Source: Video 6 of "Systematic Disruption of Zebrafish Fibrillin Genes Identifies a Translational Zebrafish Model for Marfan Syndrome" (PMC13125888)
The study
The authors disrupt the three zebrafish fibrillin genes (fbn1, fbn2, fbn3) with CRISPR/Cas9 and examine the development and function of the heart and vessels. Fibrillins are extracellular matrix proteins; fibrillin defects in humans cause Marfan syndrome.

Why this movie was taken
It is one of a set comparing wild-type and fbn3–/– embryos after dye injection. This one is a living fbn3–/– Tg(globin:GFP) embryo, injected intravenously at about 30 hours postfertilization with 500 kDa FITC-dextran and filmed at 1 hour postinjection. The view is the caudal (tail) vasculature, in a single panel. Both labels are green: globin:GFP marks erythrocytes, and FITC-dextran is the injected fluorescent tracer. Frame interval, playback speed and scale are not given.

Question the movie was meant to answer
Where are the injected dye and the labelled erythrocytes in the tail at this time, and how do the cells behave?

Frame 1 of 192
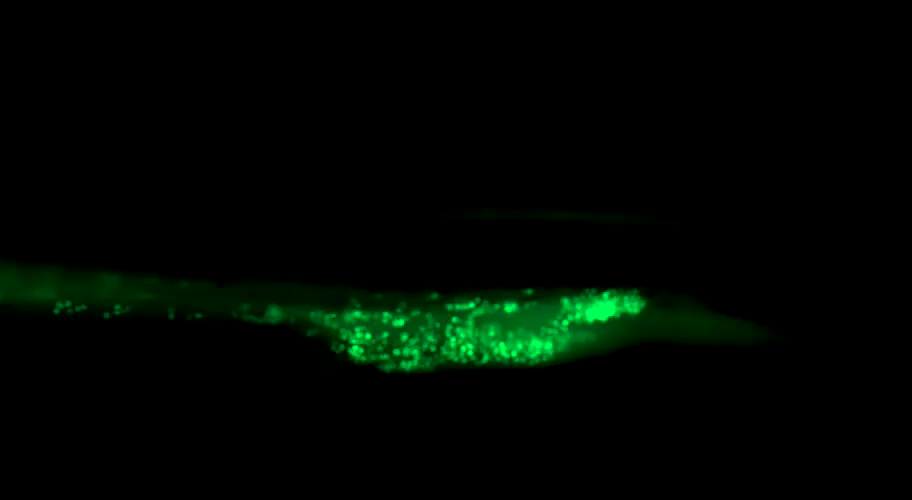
The tail circulation of a roughly 31-hour zebrafish embryo is a simple loop: the heart drives blood down the caudal artery, which turns near the tail tip and drains through the caudal vein and its ventral plexus of young, interconnected channels. The endothelium and its surrounding matrix, to which fibrillins contribute, normally hold in both erythrocytes and 500 kDa dextran, a tracer too large to cross an intact wall readily. Injecting the dextran into an fbn3–/– embryo therefore tests whether these vessels are properly shaped and sealed, while globin:GFP shows whether erythrocytes circulate.

Here erythrocytes, the bright round bodies, crowd a swollen ventral region of the tail and pack most densely toward its tip end, while only scattered cells lie along the ventral side nearer the trunk. Some line up in short files, as if in narrow channels, though motion during exposure could also smear them. A diffuse glow between the cells and into the tail tip probably includes dextran, but the shared fluorescence and tissue background prevent certainty. The cells may be pooled in a dilated venous plexus or have escaped into surrounding tissue; one frame cannot separate these. Whether they move along vessel paths or stay put will be the test.

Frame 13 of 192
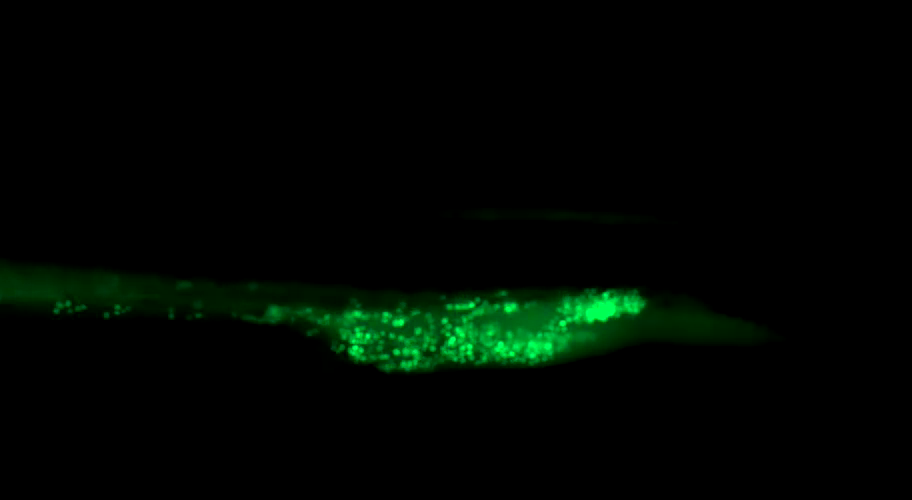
The heart is driving blood through the tail, quickly in one dorsal channel and very slowly through part of the swelling. Along the dorsal edge, a dim erythrocyte travels steadily toward the tail tip, passing above a file of stationary cells, while another leaves ahead of it and a third follows. Fainter cells nearer the trunk advance the same way. This route and direction fit the caudal artery, which is open but carries sparse cells.

The ventral erythrocytes behave in two ways. Those on the trunk-side border of the dense mass creep ventrally and back toward the trunk, into the ventral crowd, whose cells slowly rearrange; at the crowd's trunk end, others slide trunkward toward the caudal vein. This suggests a wide, slow return path. The dense mass itself, the dorsal file, the ventral-most cells at the trunk end and the scattered trunk-side cells do not move, so they lie outside it, either trapped in unperfused channels or outside the vessels. The diffuse glow shows no clear change.

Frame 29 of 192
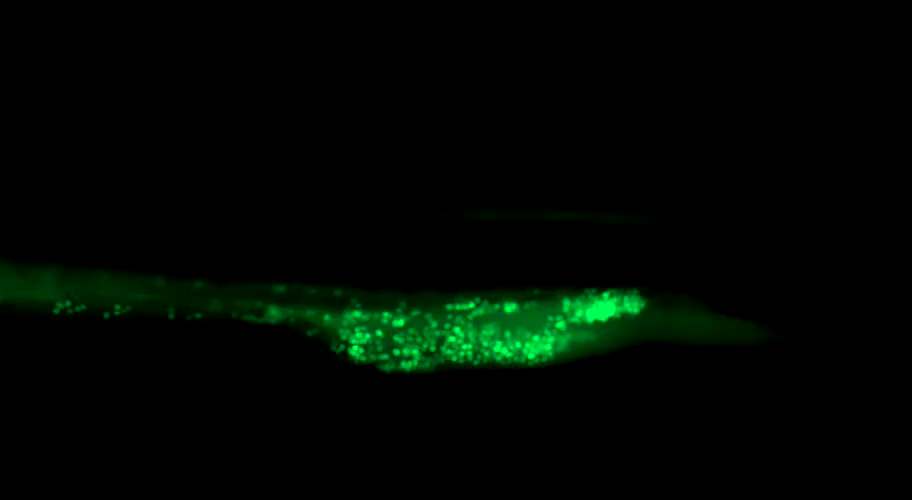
Blood both enters and leaves the tail's circulatory loop. A diffuse erythrocyte emerges beside the bright cluster at the trunk end of the swelling and moves steadily toward the trunk, just dorsal to a stationary file; fainter cells follow. This track lies ventral to the caudal artery, where several dim, spaced erythrocytes still travel tailward. The opposing streams fit arterial delivery and return through the caudal vein, so a complete block to drainage is unlikely.

The arterial cell passing above the swelling slows sharply at the dense mass and starts to bend ventrally. It joins slowly moving cells that descend along the mass's trunk-side border into the ventral crowd, so the artery probably feeds the crowd here. Cells also creep trunkward through the middle of the crowd. The dense mass, dorsal file and scattered trunk-side cells stay put beside this flow, in unperfused channels or outside the vessels. The diffuse glow shows no clear change, so it does not reveal ongoing dextran leakage.

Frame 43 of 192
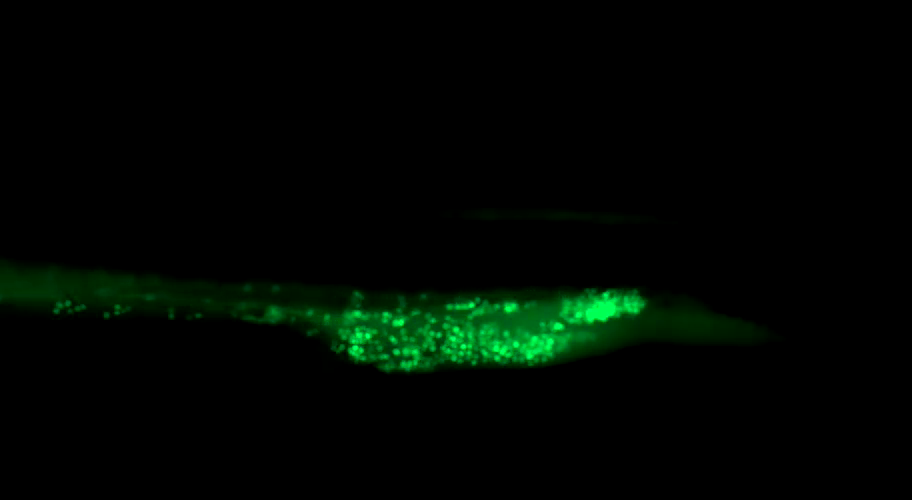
The caudal artery carries its erythrocytes past the trunk end of the swelling without supplying it there. Two dim cells pass above the first ventral cluster and continue tailward, leaving a short, faint column of cells below them unchanged. A third, brighter cell then arrives and merges with the top of that column; its onward path is not yet shown, but overlap is likelier than a ventral branch. The arterial cells speed up and then slow together, as expected from a heartbeat, although their one doubled step partway is probably a missing image.

Venous return continues: individual erythrocytes slip from the cluster past a stationary bright cell and head trunkward along the caudal vein, gaining speed as they leave. Behind them, cells file trunkward through a channel in the middle of the cluster, while cells above and below it stay fixed. The cluster therefore contains a perfused path bordered by retained blood. Neither the retained cells nor the diffuse glow visibly accumulates, so that blood was probably deposited mostly before this recording.

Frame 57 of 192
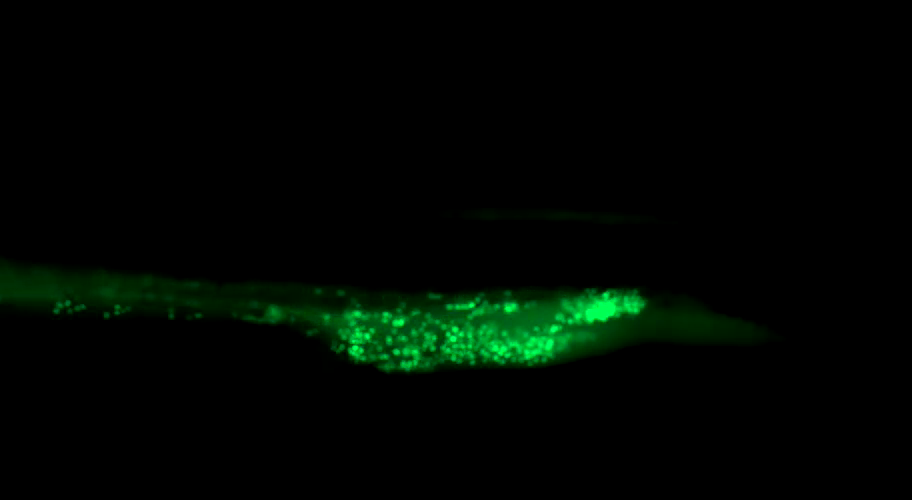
The caudal artery carries its erythrocytes straight on past the first ventral cluster. The cell that had merged there with a faint column emerges and continues toward the tail tip along the dorsal edge at a nearly constant pace, while a dimmer cell stays behind below it. A second arterial cell farther along likewise separates from a stationary cell beneath it. The column is therefore stationary cells overlapped by passing ones, not an arterial inlet.

Another pair of erythrocytes follows from the trunk, keeping nearly the same spacing, as expected for cells carried at similar speed in one open channel. Their wide separation again indicates arterial blood poor in cells.

The dorsal file just beneath this flow does not move and gains no cells, so a vessel wall probably separates it from the stream. Deeper in the swelling, erythrocytes keep creeping from the border of the dense mass into the crowd and out through the trunk-end channel. Only part of the blood is thus stagnant. The diffuse glow does not visibly change.

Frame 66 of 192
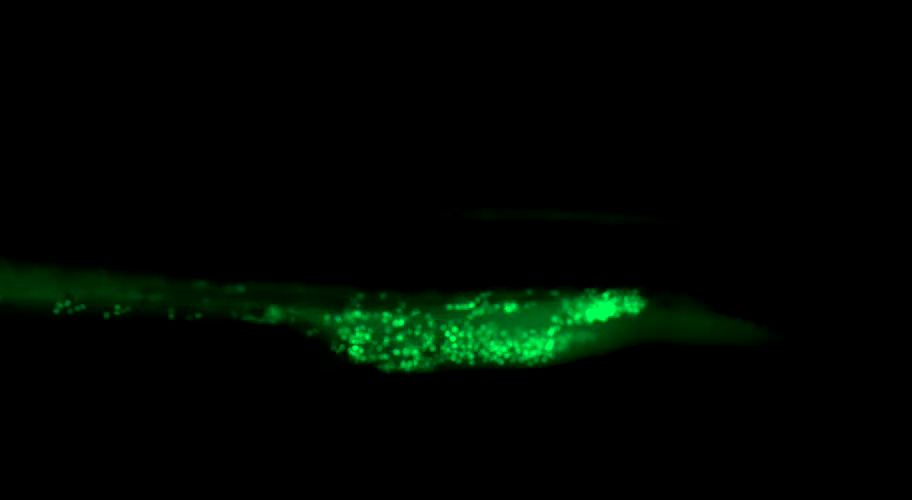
The heart is driving arterial erythrocytes along the tail in shared pulses rather than a perfectly even stream. A close pair of cells passes over the stationary dorsal file while a single cell travels ahead, and well-separated cells all slow together, then recover. The doubled step before this slowing, seen at once in artery and vein, is better explained by a missing image, but the slow phase itself fits heartbeat-driven pressure. More widely spaced cells follow above the first ventral cluster, and others approach from the trunk, so arterial delivery continues but stays sparse.

The single leading cell reaches the trunk-side border of the dense mass, above a lane of erythrocytes creeping down into the ventral crowd. The dorsal file beneath the artery neither shifts nor gains newcomers, so it lies outside this path.

The arterial path is also dimmer than the diffuse glow among and above the crowded ventral cells. If dextran contributes to that glow, it may be concentrated with the pooled or leaked blood; scattered light from the packed erythrocytes is an alternative.

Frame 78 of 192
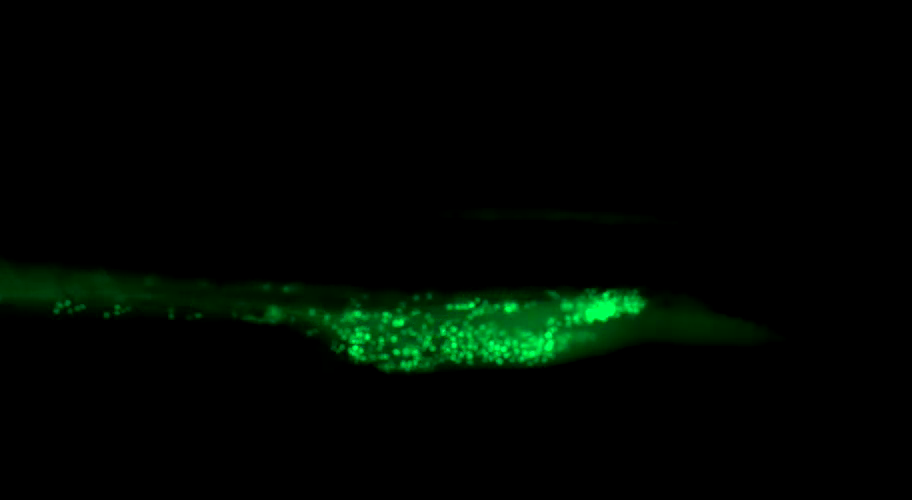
Arterial blood turns ventrally at the trunk-side border of the dense mass, giving the clearest view so far of where the caudal artery's flow goes. The leading erythrocyte leaves the straight dorsal path, bends down and slows sharply as it meets cells there. The next takes the same course, and the close pair behind them separates somewhat as its signal tilts downward near the same point. Cells ahead of them creep on ventrally and trunkward into the crowd, forming one continuous curved lane. The turn is therefore probably the artery-to-vein bend, opening into a much wider space where flow slows roughly tenfold.

The dense mass lies just beyond the bend and receives none of these cells. Nearer the trunk, a trailing arterial erythrocyte gains on its leader, perhaps because the two occupy faster and slower parts of the stream.

The crowd rearranges only slowly, as expected if one stream spreads across a dilated venous lumen. The diffuse glow shows no clear spread.

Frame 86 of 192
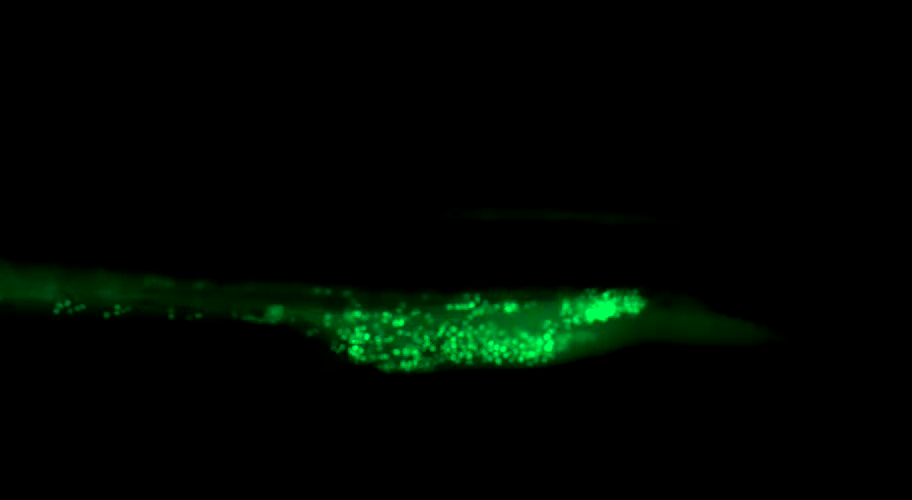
The caudal vein is draining blood from the trunk-side margin of the swelling. One erythrocyte travels trunkward with increasing speed until its signal merges with a stationary bright spot along the vein; whether it passes or stops is unresolved. Behind it, a cell creeps out from the edge of the ventral crowd and comes to lie beneath another stationary cell. Farther back, small groups file trunkward through the middle of the first cluster, between fixed cells. Speeding up toward the exit fits a wide, slow space narrowing into the vein.

Dorsally, three arterial erythrocytes pass tailward, the hindmost still slowly gaining on the middle one, consistent with different speeds across the stream. At the bend, the cells that had turned ventrally sink slowly along the border of the dense mass, behind others entering the crowd.

Arterial and venous cells share one abrupt jump of about two normal steps, which is best read as a missing image rather than a pressure pulse. The diffuse glow does not visibly change.

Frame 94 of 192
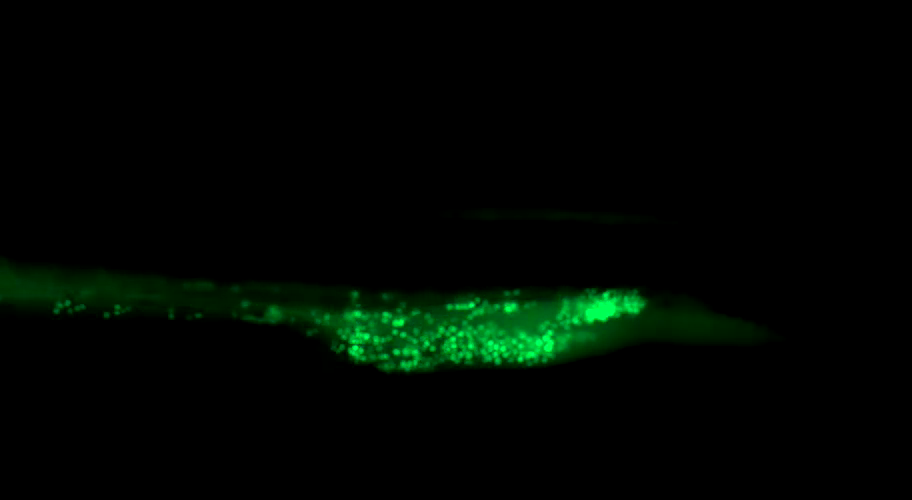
The caudal vein is still returning erythrocytes toward the trunk. The cell that merged with the stationary bright spot along the vein now emerges on its trunk side and continues, so it passed rather than stopped. At the margin of the swelling, the cell that had come to lie beneath a stationary neighbour moves off trunkward, while a fainter cell separates just dorsal to it and pulls ahead. The neighbour stays. Mobile and held cells thus lie very close together, so the slow venous path here probably runs past erythrocytes lodged at its edge or lying in a different plane.

In the caudal artery, the hindmost cell catches up with the middle one until their signals overlap, while the leader advances at a fairly steady pace. Their different speeds fit different depths within the stream. The pair's signal again meets the faint ventral column, but no cell is seen turning down it.

Behind the margin, erythrocytes thread trunkward through the first cluster, and the crowd beyond creeps with them, so the retained blood is partly flowing. The diffuse glow does not visibly spread.

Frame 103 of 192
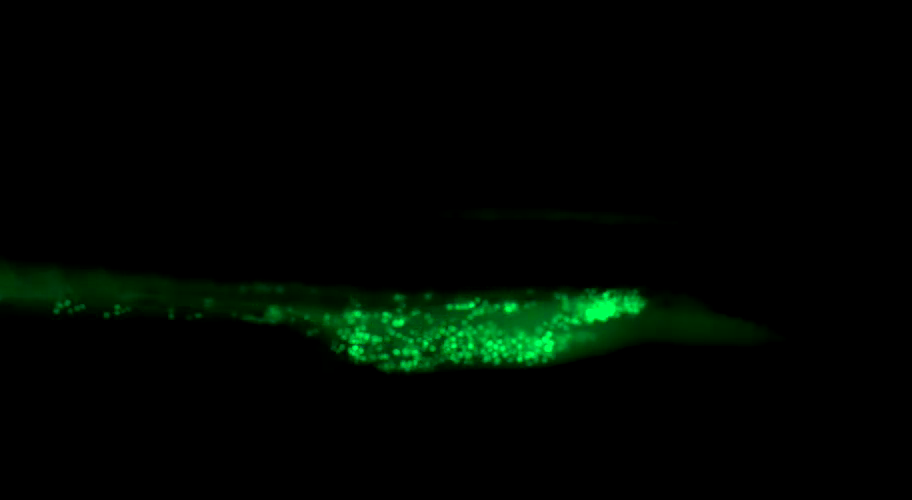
The caudal artery delivers its sparse erythrocytes past the ventral crowd and into the bend as one coherent stream. The overlapping pair above the first ventral cluster moves on tailward as a compact spot and leaves the faint column behind, as expected if that column is stationary cells. The pair and its leader keep almost constant spacing and speed up slightly midway before slowing together, a modest shared change that fits the heartbeat.

Farther along, another close pair passes over the stationary dorsal file, reaches the edge of the dense mass and starts to turn ventrally, while several faint cells follow from the trunk. Below the artery, an erythrocyte in the caudal vein continues trunkward, so return persists.

Between bend and vein, cells descend into the crowd and others file out through the first cluster, though far more slowly than arterial blood. The dense mass, dorsal file and ventral-most cells stay fixed beside this path and gain no visible newcomers. The diffuse glow does not spread.

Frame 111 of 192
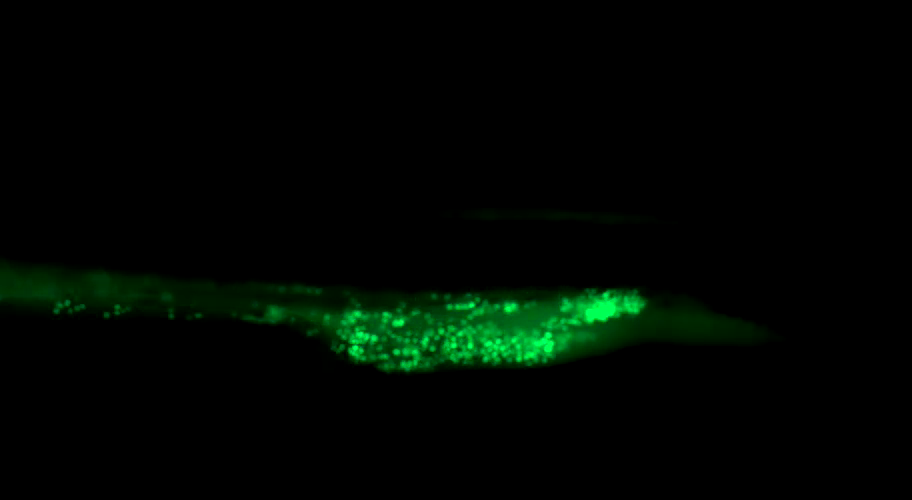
Erythrocytes in the caudal artery move at different speeds within one stream. The overlapping pair splits into two distinct cells, and the gap between them widens as the front one also begins to gain on the leader ahead. The hindmost cell may have been overtaking its neighbour, although their identities cannot be followed through the overlap. A cell nearer the vessel axis normally travels faster than one near the wall, so different positions across the lumen probably explain the separation. All three also slow together toward the end, fitting a shared pressure change; the single large early step is probably a missing image.

Faint arterial cells follow from the trunk, while an erythrocyte in the caudal vein continues trunkward, confirming ongoing return. The faint column beneath the pair's former position stays behind.

The pair that reached the bend now sinks slowly into the lane bordering the dense mass. Beyond it, the crowd creeps and small cells file through the middle of the first cluster, so much of the pooled blood is in slow transit. The diffuse glow does not visibly change.

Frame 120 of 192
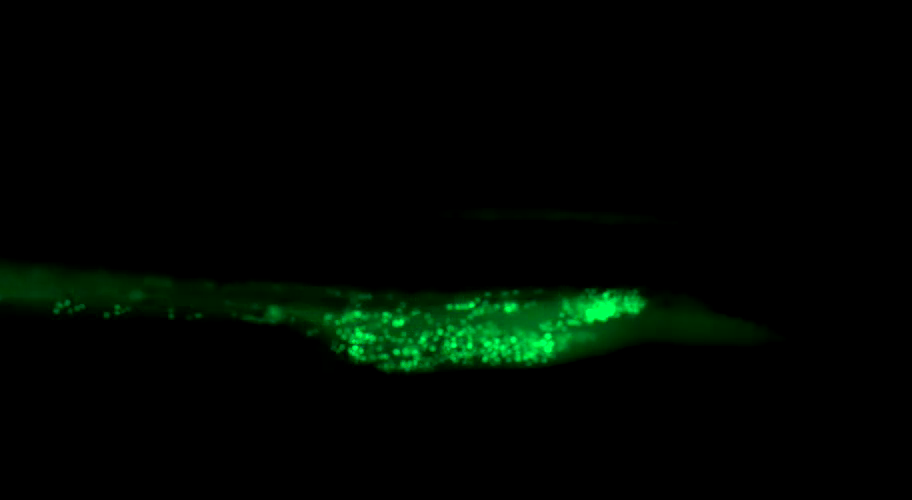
The heart now delivers a compact file of several erythrocytes down the caudal artery, so arterial supply varies over time and is less uniformly sparse than I first described. The file passes above the faint ventral column and continues tailward with its cells close together, while a looser pair follows from the trunk. Its front advances at a nearly even pace, so speed changes are small over this interval. No cell is seen turning down the column.

At the trunk-side margin of the swelling, an erythrocyte brightens, then dims while creeping trunkward, probably changing depth or overlapping others as it moves. Cells behind it draw into a slanting file toward the same exit, and a faint cell appears beside the stationary neighbour. This fits slow venous drainage through a channel that crosses the first cluster.

Deeper in the swelling, cells continue to descend from the bend into the crowd, which rearranges slowly and does not empty. The cells dorsal and ventral to the channel stay fixed, and the diffuse glow does not spread.

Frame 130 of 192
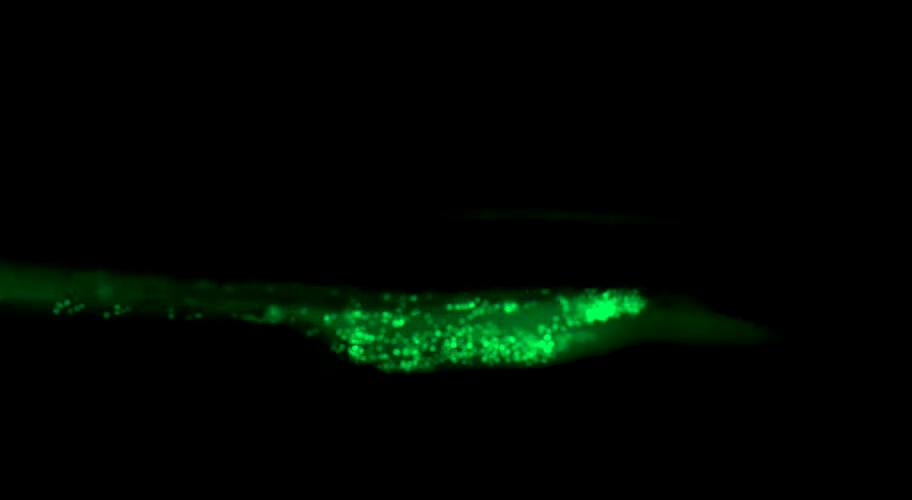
The heart keeps pushing erythrocytes down the caudal artery, and those above the first ventral cluster share a gradual slowing, which fits falling pressure between beats. At the end the compact file and a cell well behind it jump together; the cells in the vein take an enlarged step at the same moment, so a missing image explains this better than a pulse.

The file also changes shape, contracting to one compact spot with fainter signal trailing behind. Its erythrocytes are probably overlapping or shifting in depth as they separate, as expected where speeds differ across the lumen. Neither moving group sends a visible cell down the faint column.

Farther along, a group of earlier arterial cells reaches the bend, slows and gathers at the border of the dense mass. Ahead of it, cells creep down into the ventral crowd and others leave through the trunk-end channel. Arterial flow therefore does reach the pooled blood, but through the bend rather than from directly above. The dorsal file and dense mass remain fixed, without visible spread of the diffuse glow.

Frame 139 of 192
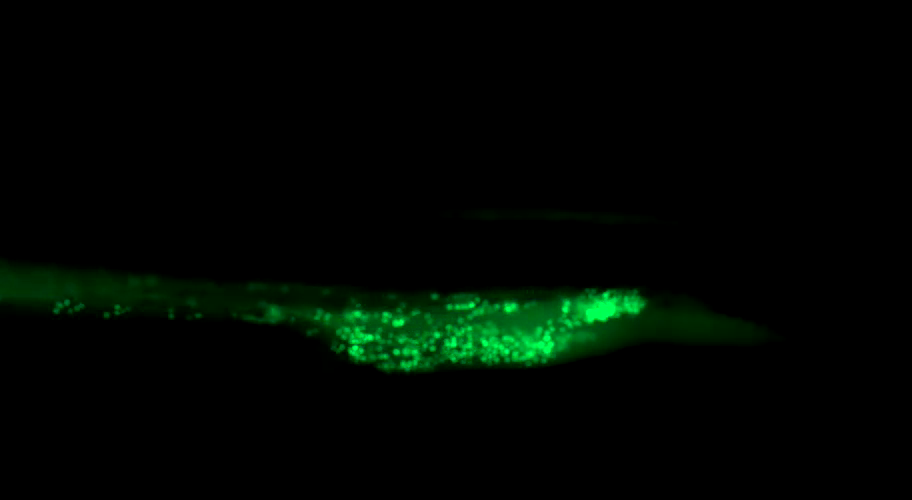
The arterial erythrocytes are spreading apart as they travel above the swelling. The compact spot elongates and dims into a faint streak over the stationary dorsal file, its front pulling ahead of its rear. This probably reflects cells at different depths and speeds within the lumen, although blur exaggerates the dimming. The single cell behind passes straight over the faint ventral column and leaves it in place, while another dim cell follows. That following cell advances at a nearly even pace, with only a slight late slowing, so the speed changes in this stream are moderate.

At the bend, the group that had gathered beside the dense mass sinks ventrally along its border, confirming that arterial cells keep moving beyond the turn. At the trunk-side margin, a bright erythrocyte draws away from the stationary neighbour it had overlapped, continuing slow venous drainage.

In the crowd between, cells shift gradually and one dims and spreads, perhaps changing depth, as expected in slowly moving blood. The dense mass stays fixed and the diffuse glow does not visibly spread.

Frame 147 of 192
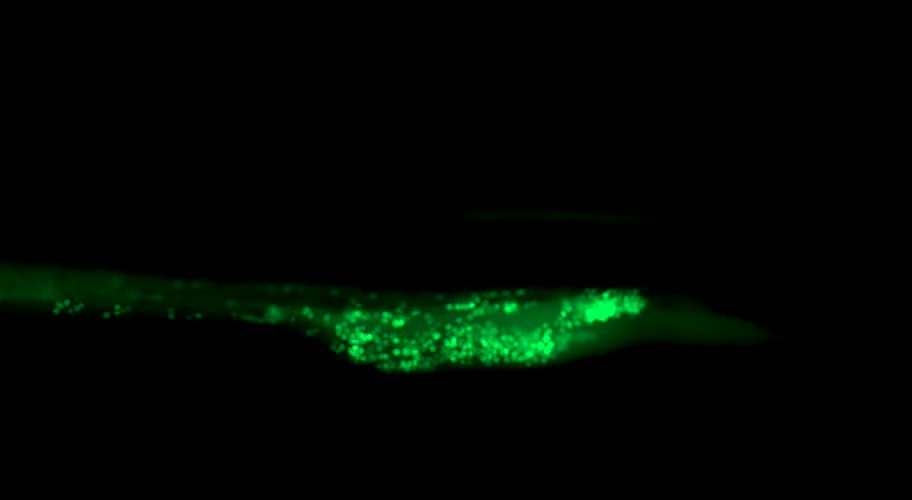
The caudal artery is spreading its compact group of erythrocytes into a spaced string. The faint streak above the stationary dorsal file resolves into several separate dim cells, and the front ones draw farther ahead toward the dense mass. This supports dispersal by unequal speeds across the lumen, rather than blur alone. The single cell behind advances evenly until its signal merges with the rear of the string, and another dim cell then comes into place behind it. The whole stream gains speed slightly, without a surge or pause.

At the trunk-side margin of the swelling, an erythrocyte slips out trunkward and gains speed, continuing venous drainage there. At the other end, the cells that turned earlier move down the border of the dense mass and into the crowd, about ten times slower than in the artery.

The dorsal file directly below the moving string keeps its arrangement and gains no cells, as do the dense mass and the ventral-most cells. The glow among them does not visibly spread, so this interval adds no evidence of active leakage.

